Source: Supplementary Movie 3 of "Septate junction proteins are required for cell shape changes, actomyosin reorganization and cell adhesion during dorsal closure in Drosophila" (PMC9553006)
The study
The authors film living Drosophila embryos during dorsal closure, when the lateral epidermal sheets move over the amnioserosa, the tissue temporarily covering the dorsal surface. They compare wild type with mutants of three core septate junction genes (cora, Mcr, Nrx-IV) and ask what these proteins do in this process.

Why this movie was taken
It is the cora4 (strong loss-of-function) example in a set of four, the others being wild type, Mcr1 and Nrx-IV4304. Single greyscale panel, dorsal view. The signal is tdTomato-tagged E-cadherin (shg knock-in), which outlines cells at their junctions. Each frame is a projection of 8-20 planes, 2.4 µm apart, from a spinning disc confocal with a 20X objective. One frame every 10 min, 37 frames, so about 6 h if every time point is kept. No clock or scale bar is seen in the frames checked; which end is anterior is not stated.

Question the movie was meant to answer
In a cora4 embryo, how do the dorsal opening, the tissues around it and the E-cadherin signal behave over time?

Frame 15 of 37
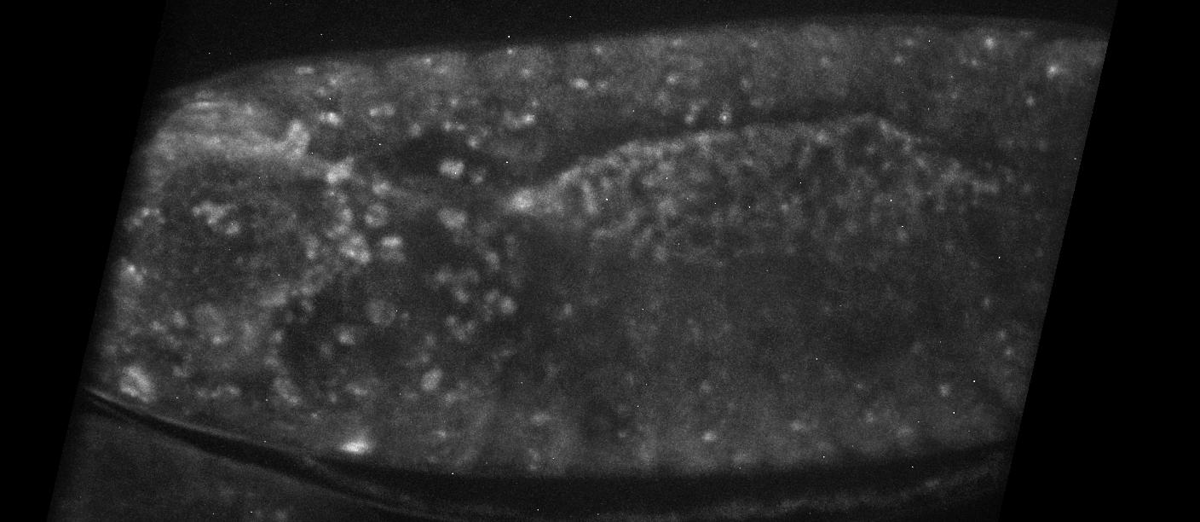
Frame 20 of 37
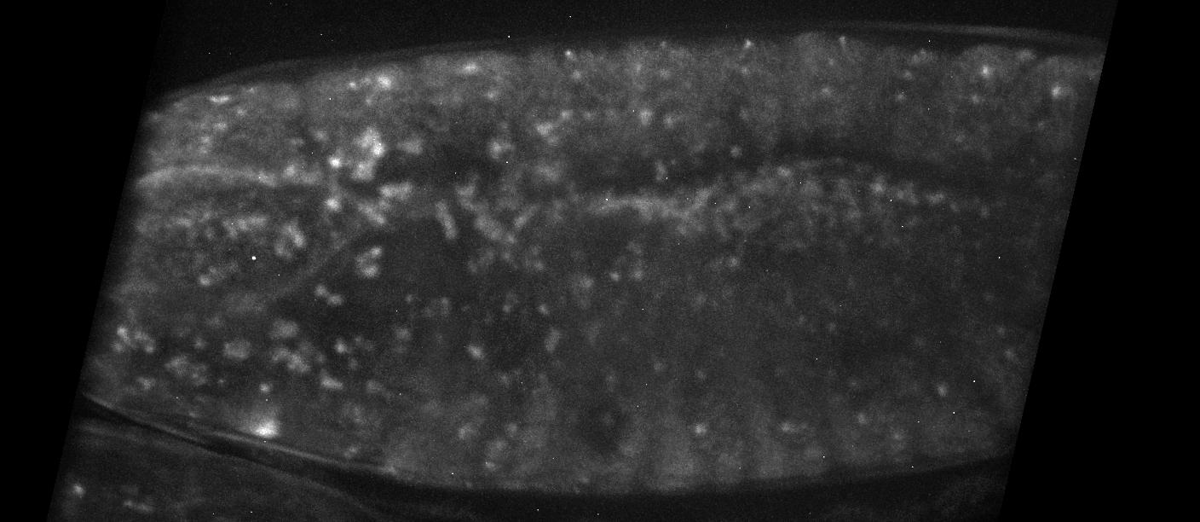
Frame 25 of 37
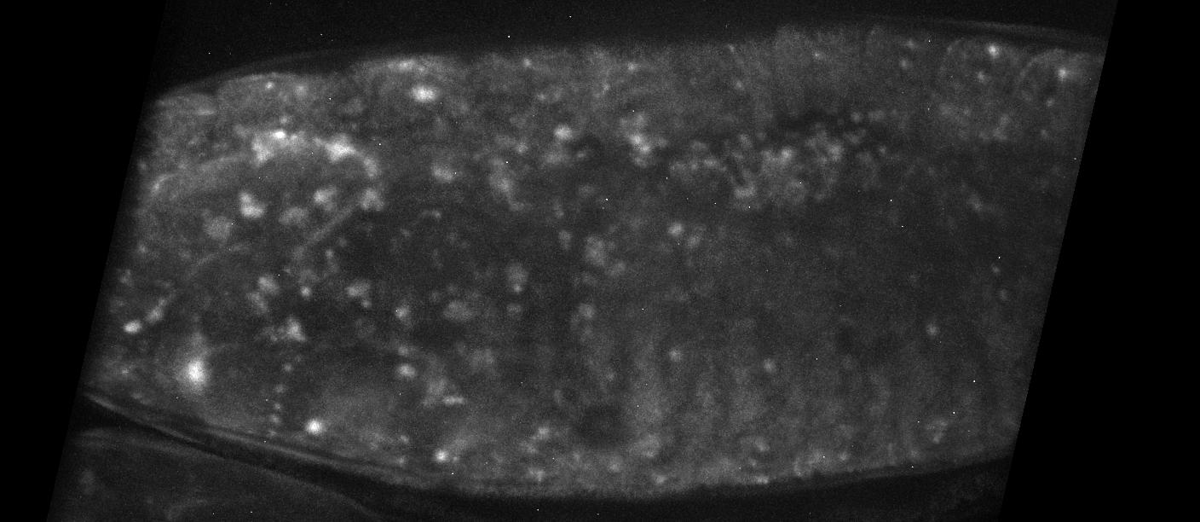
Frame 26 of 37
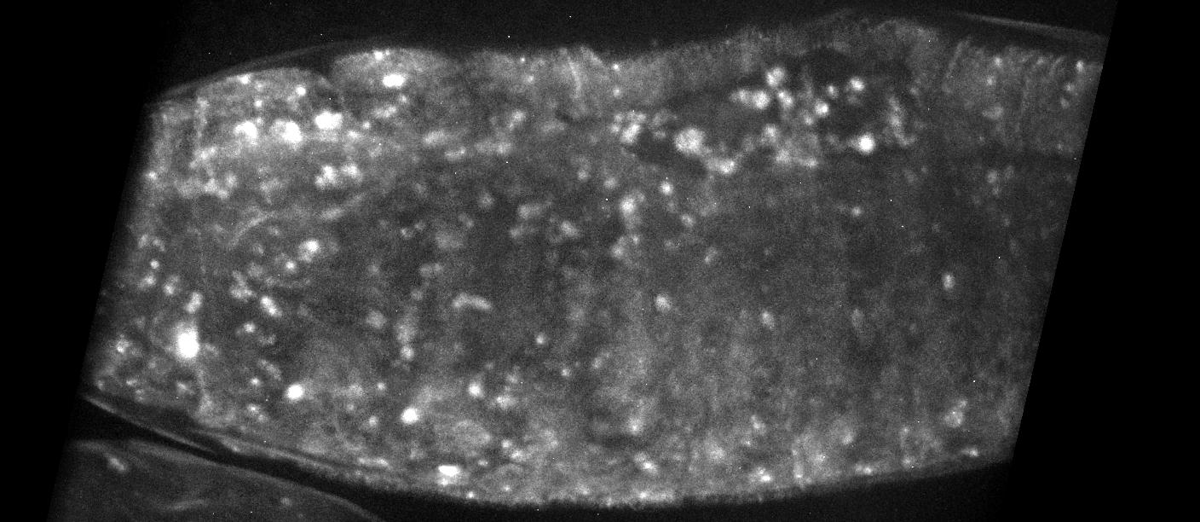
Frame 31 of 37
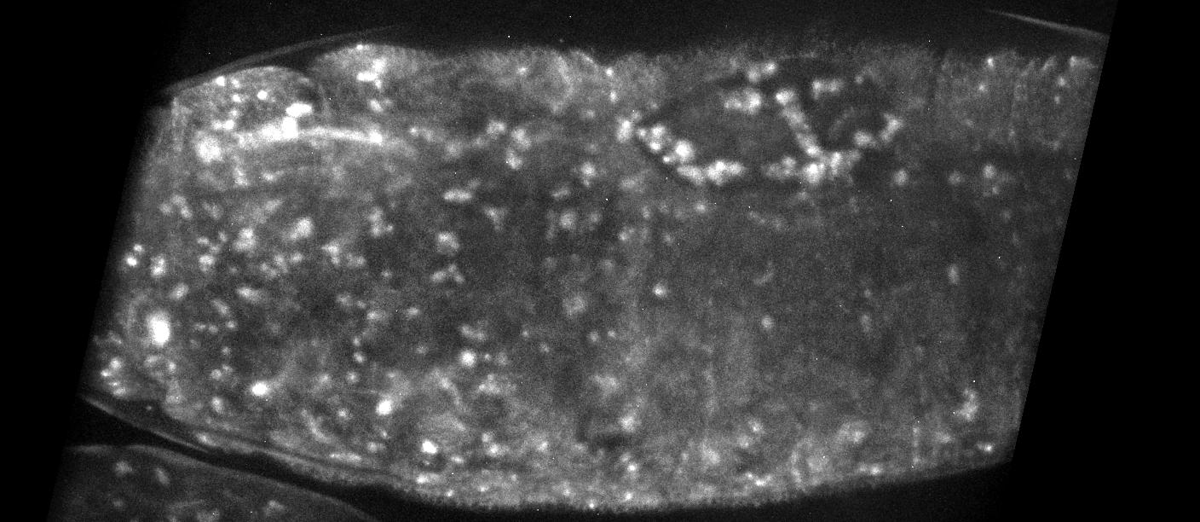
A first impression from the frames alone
Closure geometry switches: narrowing without shortening becomes shortening without narrowing. Seen: up to about frame 15 the opening narrows a lot at nearly constant length; after frame 20 the rear wedge keeps its width but shortens from both ends into an island. Inference: flank convergence and end closure may fail separately, with convergence stalling while zipping, end-cell loss or sinking continues. Cells sinking or fragmenting at the ends could give the same shortening without zipping, and the roll from frame 21 distorts projected width.

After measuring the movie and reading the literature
A stalled embryo gap that later tears
In one mutant fly embryo the gap on the back stops narrowing at roughly 30 micrometres and its rear end draws in somewhat before it tears, but the claimed shortening from both ends is not clearly there, and whether any new seam forms could not be tested.

Two tests this claim needs could not be run: whether a seam forms at each end, which needs an epidermal membrane marker, and roll correction in 3D, which needs the stacks. Registration across frames 25 to 26 was tried and failed.

During dorsal closure the epidermal flanks move together over the amnioserosa while the ends of the gap zip shut. The first reader saw this cora4 embryo narrow without shortening, then shorten without narrowing, and suggested the two modes fail separately.

The first half is right but ordinary. The gap stays near 490-500 px long to frame 17 while width drops to about 111 px. Wild type also narrows first and loses most lens length later, and the paper plots that bimodal length curve.

In the second half, the width plateau is the part that holds, in 1 cora4 embryo. A profile measure that follows wild type from 155 to 46 px gives 73-95 px, about 28-37 µm, in 6 of 6 frames from 20 to 25. It depends on the threshold: at half height the cora4 values scatter. Shortening is weaker. By eye the wedge goes from about 300 to 200 px, unevenly. A column-by-column count shows the rear end drawing in by roughly 30-75 px but no clear shortening at the front, so one of two ends is supported.

At frame 26 the opening is about 285 px long and 120 px wide, as long as the wedge of frame 20 and shifted forward. Total length therefore did not durably fall, although the rear stays drawn in. The recording also changes there in brightness and similarity, so depth or a longer interval may contribute.

The simplest account is arrested convergence followed by break-up and tearing. Mesh turning to puncta and the rimmed opening support it. Against it, the rear shortening persists, the dark gap beside the patch is present from about frame 13, and mid-patch contrast does not fall. Some real end closure followed by a tear is not excluded. Cause is untested.

The full pattern appears in 0 of 3 other movies; Mcr1 alone shows a width stall, by eye. A second cora4 embryo, in Fig. 7B, narrows with little shortening in the stills seen.

The paper already reports slow or arrested late closure, tearing in 87.5% of cora4 embryos and E-cadherin loss, and stars this embryo's tear at 228 min. Elsewhere, shot mutants converge but zip poorly and DAAM mutants show a long width arrest. What remains is a width plateau in one embryo.

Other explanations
1. Some real end closure, mainly at the rear, with stalled flanks, then a tear that reopens the gap forward (about 25%). For: rear end draws in and stays in; thin front line at f19-21 resembles wild type f18-20; two cora4 curves in Fig. 1B rise before their tear point. Against: no seam visible at either end, front shortening not shown by the column test, opening at f26 as long as the f20 wedge.
2. Depth, display or fading (about 10%). For: rear-end texture 2.08 to 0.94 of background, non-monotonic length, recording change at f26. Against: mid-patch contrast does not fall, so uniform fading fails; mesh changes form.
3. Roll makes the plateau (about 5%). For: lower and upper flanks move by different amounts, so their projected spacing falls ~32 px, which could equally be true convergence. Against: assumed-cylinder correction is ~10% and would make late width larger, not smaller.
4. Ordinary lens geometry. Accepted for the first half: wild type lens width 165 to 85 px and length ~465 to ~390 px from f14 to f17, then length ~390 to ~110 px by f20 (by eye). Does not explain the plateau.

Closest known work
Nearest, opened: PMC9553006 itself. Same embryo, slow or arrested late closure, E-cadherin loss, tearing. Left as new: only a width series showing a plateau in 1 embryo.
PMC9102720, formins (opened, keyword passages): hole width and zipping speed measured separately. In DAAM mutants width arrests for 100-120 min after 150 min; frl mutants have a raised length-to-width ratio. Same: late width plateau separable from zipping. Differs: gene, and closure later completes.
PMC5339884, shot (opened): width and length series with the Hutson model; convergence continues while zippering fails. Same: the modes fail separately. Differs: opposite direction.
PMC10803605, PMC4718732, PMC3208594: abstracts only, not opened; leads on adhesion loss in closure.

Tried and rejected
Otsu segmentation of texture followed wild type in later frames but failed in cora4 (image border or part of the tissue); its cora4, Mcr1 and Nrx-IV numbers are not used. The profile measure failed in early frames and for Mcr1 and Nrx-IV, where it mostly caught one edge, so those rest on by-eye readings; only the 35% width was usable. Texture maps were too dot-dominated late. Registration across f25-26 failed twice (scores 0.20-0.32 in a check, 0.23-0.36). The column puncta test is confounded at the front by fixed bright spots. My first reading, that the f26 opening shows the shortening was not durable, is narrowed: it holds for total length, not for the rear end. Searches 24-26, 32, 33 and 36 found no paper on this switch in a septate junction mutant.

